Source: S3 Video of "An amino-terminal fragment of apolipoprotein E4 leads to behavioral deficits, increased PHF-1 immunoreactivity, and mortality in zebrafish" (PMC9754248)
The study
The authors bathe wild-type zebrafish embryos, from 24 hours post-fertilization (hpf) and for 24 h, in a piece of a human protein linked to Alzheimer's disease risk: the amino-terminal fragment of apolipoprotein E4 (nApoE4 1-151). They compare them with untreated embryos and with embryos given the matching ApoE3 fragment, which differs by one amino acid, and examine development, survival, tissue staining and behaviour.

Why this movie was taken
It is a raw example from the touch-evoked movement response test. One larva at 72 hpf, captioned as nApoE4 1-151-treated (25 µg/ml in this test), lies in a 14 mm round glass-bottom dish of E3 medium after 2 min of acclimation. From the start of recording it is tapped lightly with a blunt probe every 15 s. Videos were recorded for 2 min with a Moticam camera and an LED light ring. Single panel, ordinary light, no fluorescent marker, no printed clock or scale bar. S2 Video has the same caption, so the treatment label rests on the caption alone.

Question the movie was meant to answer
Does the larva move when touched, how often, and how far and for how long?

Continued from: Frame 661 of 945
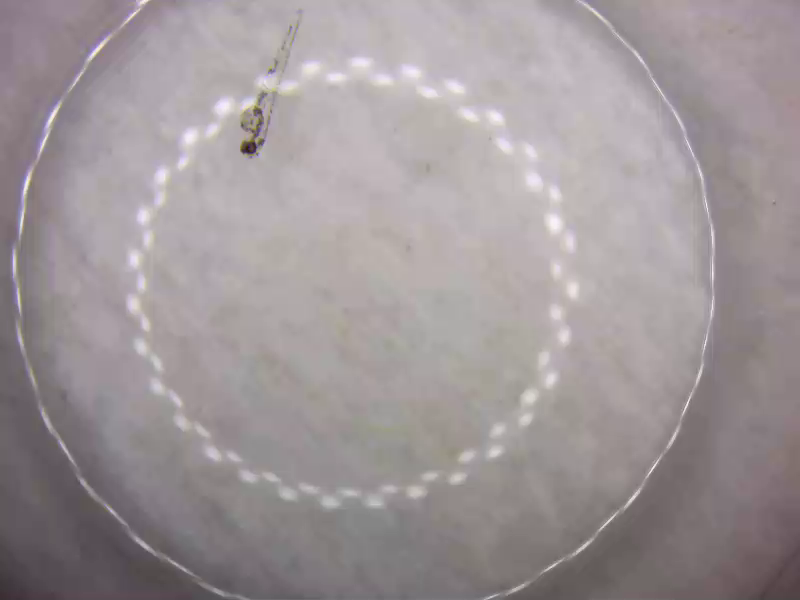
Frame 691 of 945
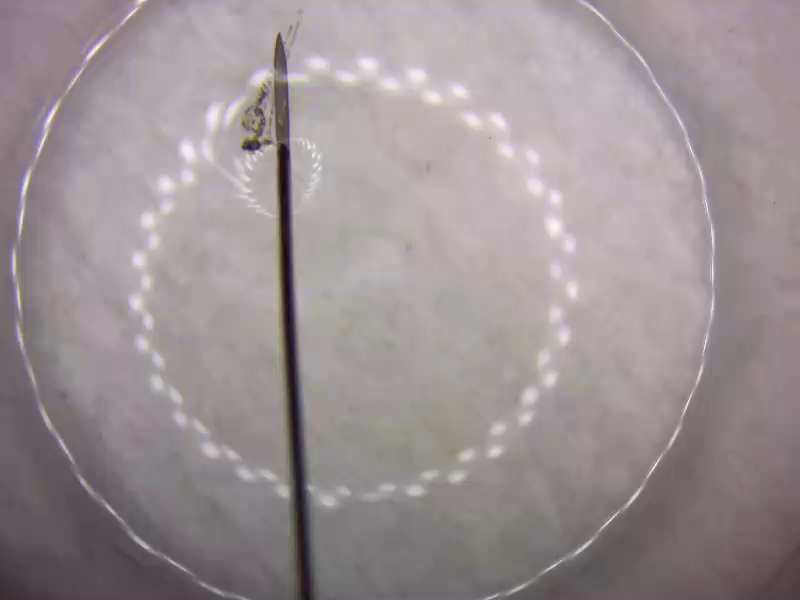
The larva stays at rest through most of a new probe approach and has not visibly escaped even as the probe enters the water beside its trunk and tail. The probe crosses its snout and then its trunk, but the light-ring reflection is undistorted, so it was probably still above the surface. The head overlap therefore tested a moving shadow at most, not trigeminal touch.

Water contact becomes clear only in the last second or so. The head, yolk and tail tip keep nearly the same places, and the apparent stretching of the head toward the probe is probably refraction by the curved water surface. Water movement reaching the lateral line and inner ear has not produced visible swimming. If the submerged tip touches the tail, Rohon-Beard neurons would be the main entrance to the escape circuit, but contact is unproven. This is not yet a failed response or evidence of an nApoE4 effect.

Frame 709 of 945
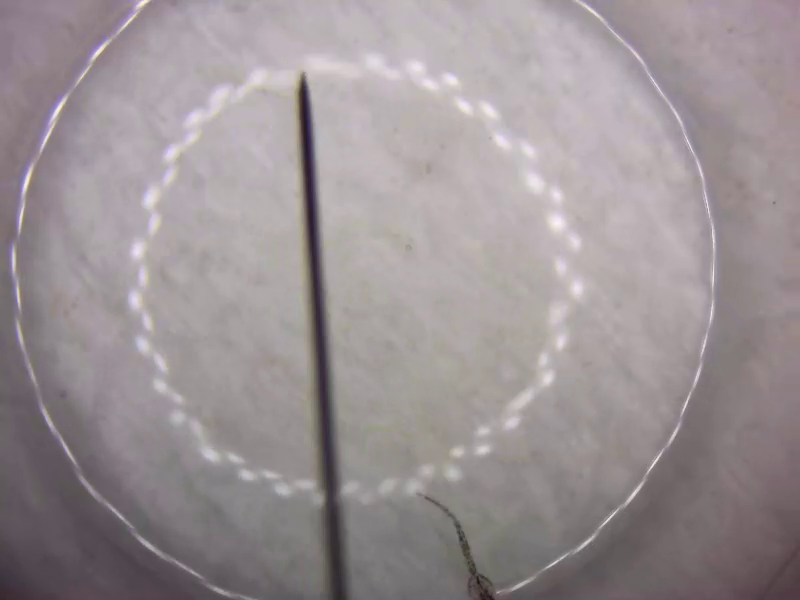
The larva now launches a vigorous escape, so its circuit can still start and power swimming after two rounds of contact without one. It rests for about 1.5 s while the submerged probe lies along its trunk and tail. Then, within about a quarter of a second, it is in mid-dish, nearly two body lengths away, blurred and thrown into an S-shaped curve. As quickly again its head reaches the opposite wall, roughly 3.5 body lengths from the start, farther than the first escape.

The opposing bends are the first direct sight of the spinal rhythm: left and right motor pools alternate as the wave of contraction passes tailward. The probe tip overlapped the tail just before, so Rohon-Beard neurons probably triggered the response, though contact itself is hidden and the delay after the first overlap suggests that a late shift of the tip mattered. The larva veers toward the probe's side and must cross its line, so the path was not simply away from it.

This rules out a lasting motor or neuromuscular failure in this larva. The earlier omissions must then lie in how the head contacts were delivered or in a temporary or site-dependent rise in sensory or central threshold, to which nApoE4 could contribute. The wall may again cut the swim short.

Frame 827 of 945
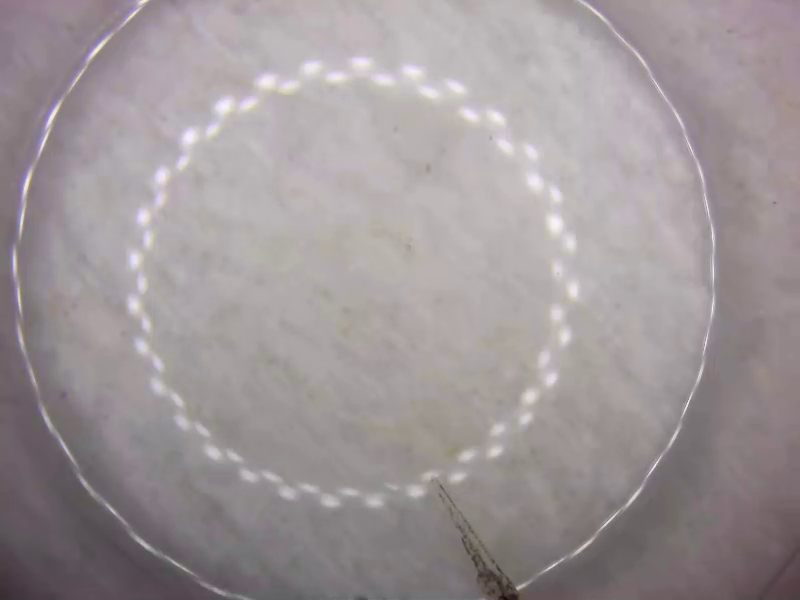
The larva's escape ends and it returns to rest. The tail, still bent at the wall, straightens within about a quarter of a second, and the probe is gone soon after; from launch to a straight body the whole swim took about one second at most. The rhythm has therefore shut off cleanly, probably because the brief hindbrain command faded and left the spinal circuit without drive. As the motor neurons fall silent, muscle relaxes and the springy notochord helps restore a straight axis. This gives no sign of a lasting spasm or runaway swimming.

Over the following seconds the body settles slightly along the wall and rolls from a narrow, back-up view toward its side, with no tail beats. Trunk and tail then keep their position and heading to the end of the interval. The slow roll looks like passive toppling once swimming stops.

The wall probably helped stop the swim, so its length is not a measure of endurance or of an nApoE4 effect. The front of the body lies at the edge of the view, so small head or fin movements could be missed. No new tap is visible, so this quiet is not a failed response.

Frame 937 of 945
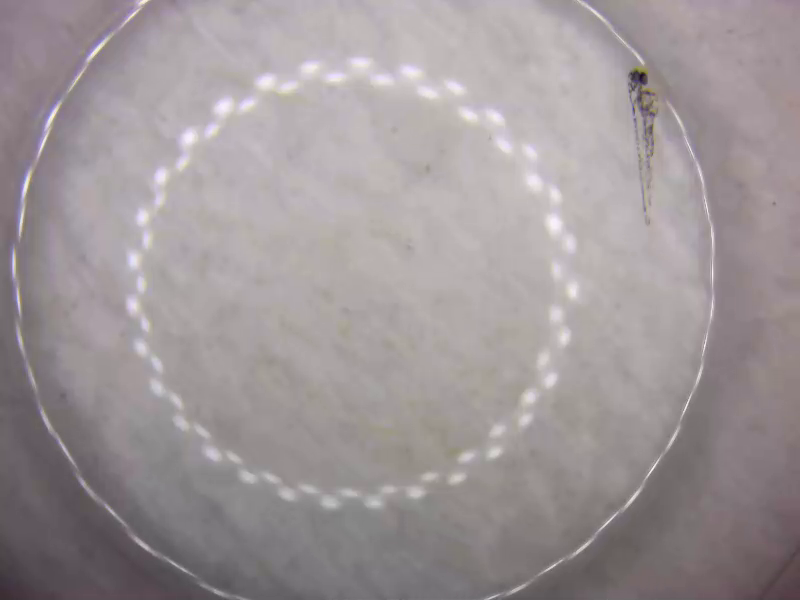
The larva makes a third long swim, so its escape machinery still works about 17 s after the second. The probe passes over it, goes outside the wall and returns to lie beside its head. Within the next quarter of a second the larva is already about 1.5 body lengths away and blurred. It reaches the wall roughly 3.5 body lengths from the start in under a second, with its heading changed by well over 90°, then straightens and stays in place for the last 11 s or so.

The close timing makes a touch-evoked escape much more likely than a spontaneous swim, although the head lies at the edge of the view and contact is hidden. Sensory input, probably trigeminal, would have recruited hindbrain neurons for the turn and the spinal rhythm for propulsion.

In mid-swim and on arrival both eyes show from above; over the next two seconds or so the body rolls slowly until the yolk hangs to one side. The larva apparently holds itself upright by active swimming, probably guided by the inner ear, and topples passively once the muscles relax.

Strong but inconsistent responses argue against paralysis; one animal cannot establish an nApoE4 effect.

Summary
Touch excites trigeminal or Rohon-Beard neurons, which recruit hindbrain escape neurons. Spinal circuits then alternate left and right muscle contractions. Times assume a 2 min recording; the five probe rounds then come about 17-29 s apart, not every 15 s, so either the taps were late or all times here are too long.

At about 10 s, a tap beside the eye was followed within a quarter of a second by a turn of well over 90° and a swim of about two body lengths to the wall. At about 32-37 s the larva did not escape: the probe first pressed beside its snout, probably against the wall, then passed above the water, then entered the water and pulled the larva passively about half a body length. At about 61-65 s the tip pushed its head aside and then dragged the head round, pivoting the body about 55°, again without escape. At about 89 s, with the probe along its trunk and tail, it swam roughly 3.5 body lengths in about half a second, showing S-shaped bending. At about 107 s, with the probe beside its head, it swam about 3.5 body lengths again. Between these events it rested, nearly straight. The sensory-to-muscle chain therefore works, but its recruitment was inconsistent.

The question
The movie answers this. The larva moves when touched in three of five rounds (launches at frames 81-83, 703-705 and 841-843); in two rounds (255-293 and 483-511) it was physically moved by the probe without escaping. Swims covered about 2-3.5 body lengths, and each was over within about a second. Walls may have shortened all three. Contact force is uncertain, and taps were irregular. In the companion clip an untreated larva escaped from its first two taps but in a later round lay still, apart from passive deflection, with the probe over its trunk, so missed responses are not unique to treatment. One animal cannot show an nApoE4 effect.

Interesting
1. Escape was nearly all-or-none: absent during two rounds of head contact and dragging, vigorous before and after. This could reflect slow pressure or a raised escape threshold. Habituation is less likely, since it was produced elsewhere with 120 pulses at one per second (PMC6449028). In another study wild-type larvae answered about 98% of water jets to the ear region and 76% to the tail (PMC8503961). The variation is certain, its cause unknown. Calibrated taps of varied speed, site and interval, with calcium imaging of trigeminal and Mauthner neurons, would separate these.

2. The larva rested on its side but showed both eyes from above during the first and third swims, then rolled over: at once at the wall after the first, over about two seconds after the third. Active swimming, guided by the inner ear, may right it before the swim bladder inflates. Confidence in the posture change is high, in its cause moderate. The untreated larva in the companion clip rested tilted but with both eyes visible; one animal each settles nothing. Side-view high-speed filming, swim-bladder scoring and vestibulo-ocular tests in all groups would show whether treatment matters.

3. All three long swims ended at the wall. Collision may stop swimming, or touching the wall with the head may trigger stopping through trigeminal input. Confidence in the mechanism is low, since chance collision is likely in a small dish. Repeat taps in wider dishes, with and without trigeminal ablation, tracking deceleration before and after contact.

